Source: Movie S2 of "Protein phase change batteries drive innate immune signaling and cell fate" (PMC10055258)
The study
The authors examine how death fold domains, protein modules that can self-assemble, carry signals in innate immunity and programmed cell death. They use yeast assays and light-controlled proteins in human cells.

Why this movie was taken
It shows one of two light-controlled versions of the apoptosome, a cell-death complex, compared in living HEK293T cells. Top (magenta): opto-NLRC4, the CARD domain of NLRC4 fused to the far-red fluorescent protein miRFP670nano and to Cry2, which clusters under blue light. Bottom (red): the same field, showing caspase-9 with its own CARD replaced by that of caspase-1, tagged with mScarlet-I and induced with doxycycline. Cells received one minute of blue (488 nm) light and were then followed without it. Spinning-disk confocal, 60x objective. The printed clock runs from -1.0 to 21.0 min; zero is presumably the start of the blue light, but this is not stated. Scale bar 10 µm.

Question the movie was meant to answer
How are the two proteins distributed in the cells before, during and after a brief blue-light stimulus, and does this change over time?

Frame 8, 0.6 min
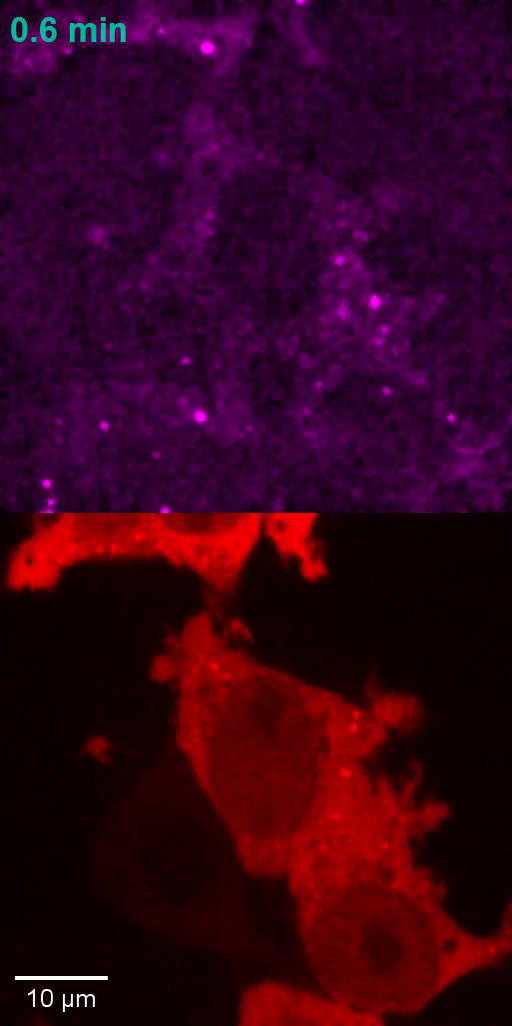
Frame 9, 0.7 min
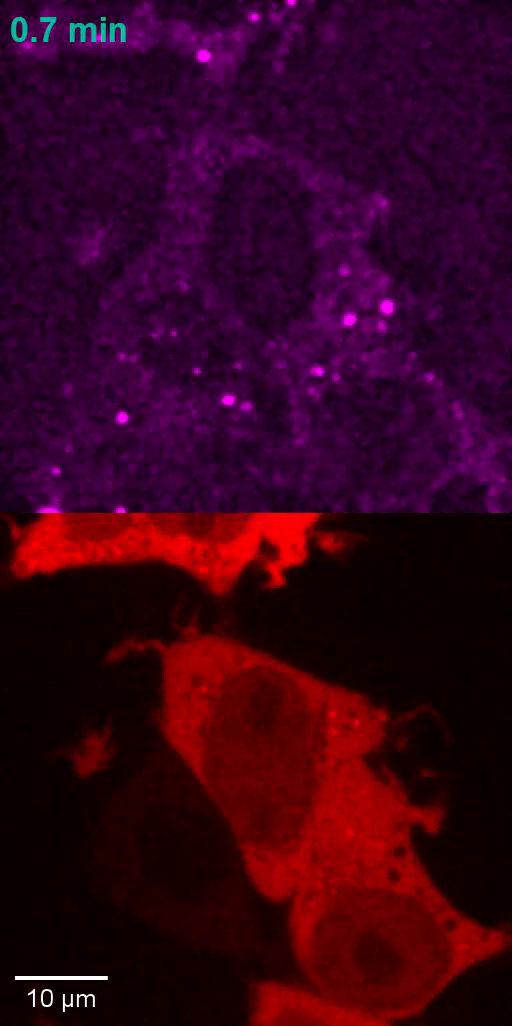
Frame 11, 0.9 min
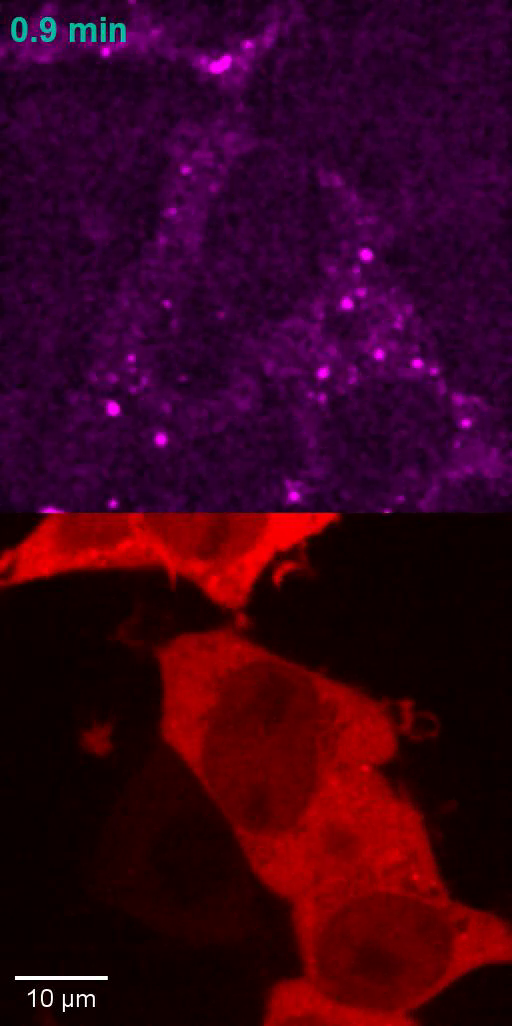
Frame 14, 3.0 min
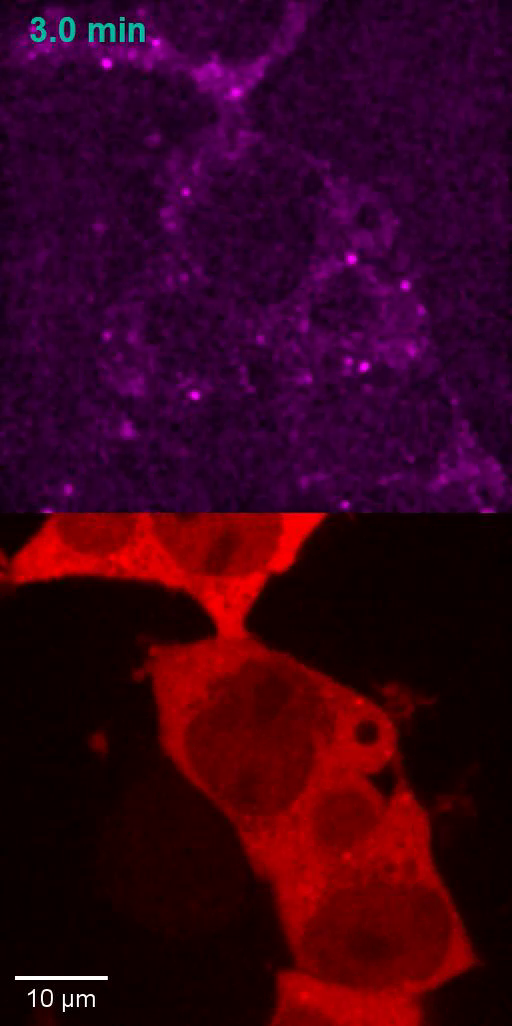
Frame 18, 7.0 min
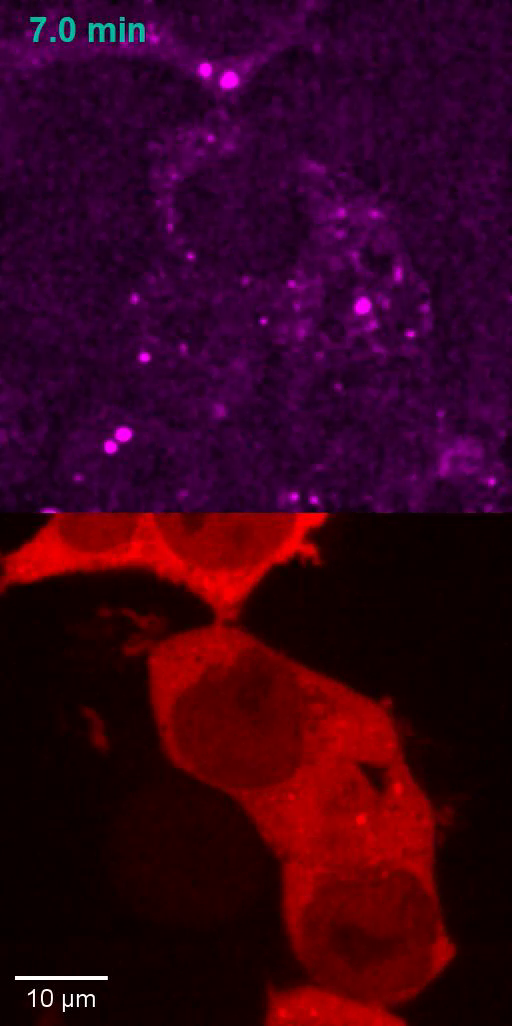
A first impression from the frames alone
Caspase-9 appears to load onto seeds minutes after the seeds form, not in step with seed brightness. Frames: prominent opto-NLRC4 seeds stand out here at 0.7-0.9 min, yet the brightest seed at 0.7 min has no obvious caspase-9 partner. At 7.0 min a prominent seed in the same region carries a bright caspase-9 spot. Knowledge: diffusion of a soluble cytoplasmic protein across a few micrometres takes about seconds, so supply should not set a lag of minutes. Inference: a light-made cluster may first be a loose Cry2-held gathering that offers few usable ends to the caspase-1 CARD, and become competent only after its NLRC4 CARDs order into a polymer-like nucleus. Movement between sequential exposures of the two channels could hide early pairs, and the later seed may simply contain more protein.

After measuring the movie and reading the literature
Largest seeds may hold more caspase-9 later
Some light-made protein seeds already carry the death enzyme caspase-9 within the first minute, so there is no general delay of minutes, although the very largest seeds seem to hold more of it later, a hint that rests on about four early seeds in one movie.

The first reader compared two seeds: an opto-NLRC4 seed at 0.7 min with no caspase-9 on it, and one at 7 min with a bright caspase spot. The proposal was that light-made seeds recruit caspase only after maturing for minutes. A direct test, following single seeds with both channels imaged together in depth and against an interface mutant, cannot be run on this movie.

The two spots are there. As a rule they mislead. Within the first minute 11 of 29 bright-seed images carry caspase, including a neighbour of the empty seed in the same frame. Seeds matched in the two lower brightness classes carry no significantly different caspase share early and late (12 vs 22 and 7 vs 23 linked seeds). A general lag of minutes is therefore not supported.

What remains concerns only the largest seeds. There the caspase share is 0.10 early and 0.24 after 7 min, in about 4 against 17 linked seeds (p=0.013), and pixels without display clipping agree (p=0.016). Allowing for movement between channels and subtracting local background, the difference halves and is not significant (p=0.17). Only one of the four early seeds is empty. A single plane cannot exclude that it belongs to an overlapping caspase-poor cell, which does contain such seeds.

Caspase also becomes proportional to seed size, but at matched range this is clear only at 17-21 min: rank correlation 0.87, against 0.18 in the first minute and 0.47 at 7-16 min with wide intervals. The panels align within a pixel, bleed-through is negligible and cytoplasmic caspase is steady.

Movie S1, with another protein pair, shows caspase puncta arriving with the seeds during the light. In the paper, Fig. 3C plots both proteins clustering slowly with caspase not behind, and the text says puncta form within a minute and keep growing. Fig. 3D shows this field; Fig. S5 does not show this pair. The same laboratory reported with CARD9 seeds that BCL10 assembly follows seed formation and fails with interface mutants, so even a confirmed delay would be a known kind of event.

I read this as early, uneven recruitment followed by joint slow growth (about 0.65). Seed maturation is an untested possibility (about 0.12). The cause of the brightest-class difference was not seen.

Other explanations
1. Maturation of loose Cry2 clusters into an ordered template. FOR: one of about four brightest early seeds is empty for two frames; higher late ratio in that class. AGAINST: loaded seeds coexist with it and occur earlier; dimmer seeds (19 early, 45 late) show no significant change; significance is lost with local null subtraction. The tests it needs (tracked seeds, simultaneous two-camera z-stacks, NLRC4 interface mutant) cannot be run on these files. Probability about 0.12.
2. The empty bright seed lies in a caspase-poor cell or another layer. FOR: the adjacent poor cell has equally bright seeds without red; with only about four early seeds, one such seed pulls the mean down. AGAINST: it projects on caspase-rich cytoplasm, and the other three early seeds (0.09-0.16) are also below the late mean. Single plane cannot decide. Probability about 0.15.
3. Channel delay with motion. FOR: a 4-px search with null shrinks the brightest-class gain from 0.14 to 0.07. AGAINST: four empty early images have no distinct red spot within 14 px. About 0.04.
4. Greater mass of the late seed or magenta clipping. FOR: the quoted late seed is larger; 10-30% of pixels clipped in many of the brightest. AGAINST: clip-free pixels still give 0.05 vs 0.21 (p=0.016). About 0.04 as sole cause.

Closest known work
Nearest: PMC9342958 (opened at passages), same laboratory and design: CARD9 CARD-Cry2 seeds peak about 5 min after a pulse; BCL10 puncta begin within 6 min, initially on the seeds; R18W and R70W seeds cluster with comparable kinetics without nucleating BCL10. Same: client follows a light-made CARD seed. Different: other proteins, a pulse of 1 s, 2 min sampling. Left as new here: only a seed-level caspase/seed ratio for NLRC4 and caspase-1 CARD, with a tentative late rise in the largest seeds.
PMC13012725 (opened at passages): journal version, same movie, no lag in passages read; notes polymer stability as an alternative for amplification.
PMC10318405 (opened at passages): ASC oligomers change and favour caspase-1 CARD recruitment after potassium efflux; different scaffold and trigger.
PMC5482817 (not opened, abstract seen): CRY2clust clusters rapidly by itself.

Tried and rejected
Results against late loading: no change at 7,000-12,000, where the null-subtracted image-level ratio even falls, -0.09 [-0.19, -0.01] (seed-level -0.07, p=0.29); no significant change at 12,000-18,000; pooled null-subtracted comparison flat; brightest class p=0.17 in the strict version; the seed linked by eye in frames 9-11 had ratios 0.17, 0.15, 0.10 and did not load over those 12 s; central cytoplasm only: 0.12 early, 0.19 at 7-11 min, 0.14-0.15 later, not monotone. 
My first report said several of the brightest early seeds were empty; linking shows 2 of 7 images, probably one seed. It also used an unmatched range for the correlation rise; range-matching leaves the last epoch as the only clear one. 
Peak-contrast matching gave higher late values (+8 to +11 grey levels, intervals just above zero) but peaks are clipped. Nearest-spot pairing rises from 0.11-0.12 to 0.29-0.33 (chance up to 0.05) but follows seed visibility. A check gave no output; rerun as 16. Tracking through the 1 min intervals was not reliable, so linked-seed counts are approximate.

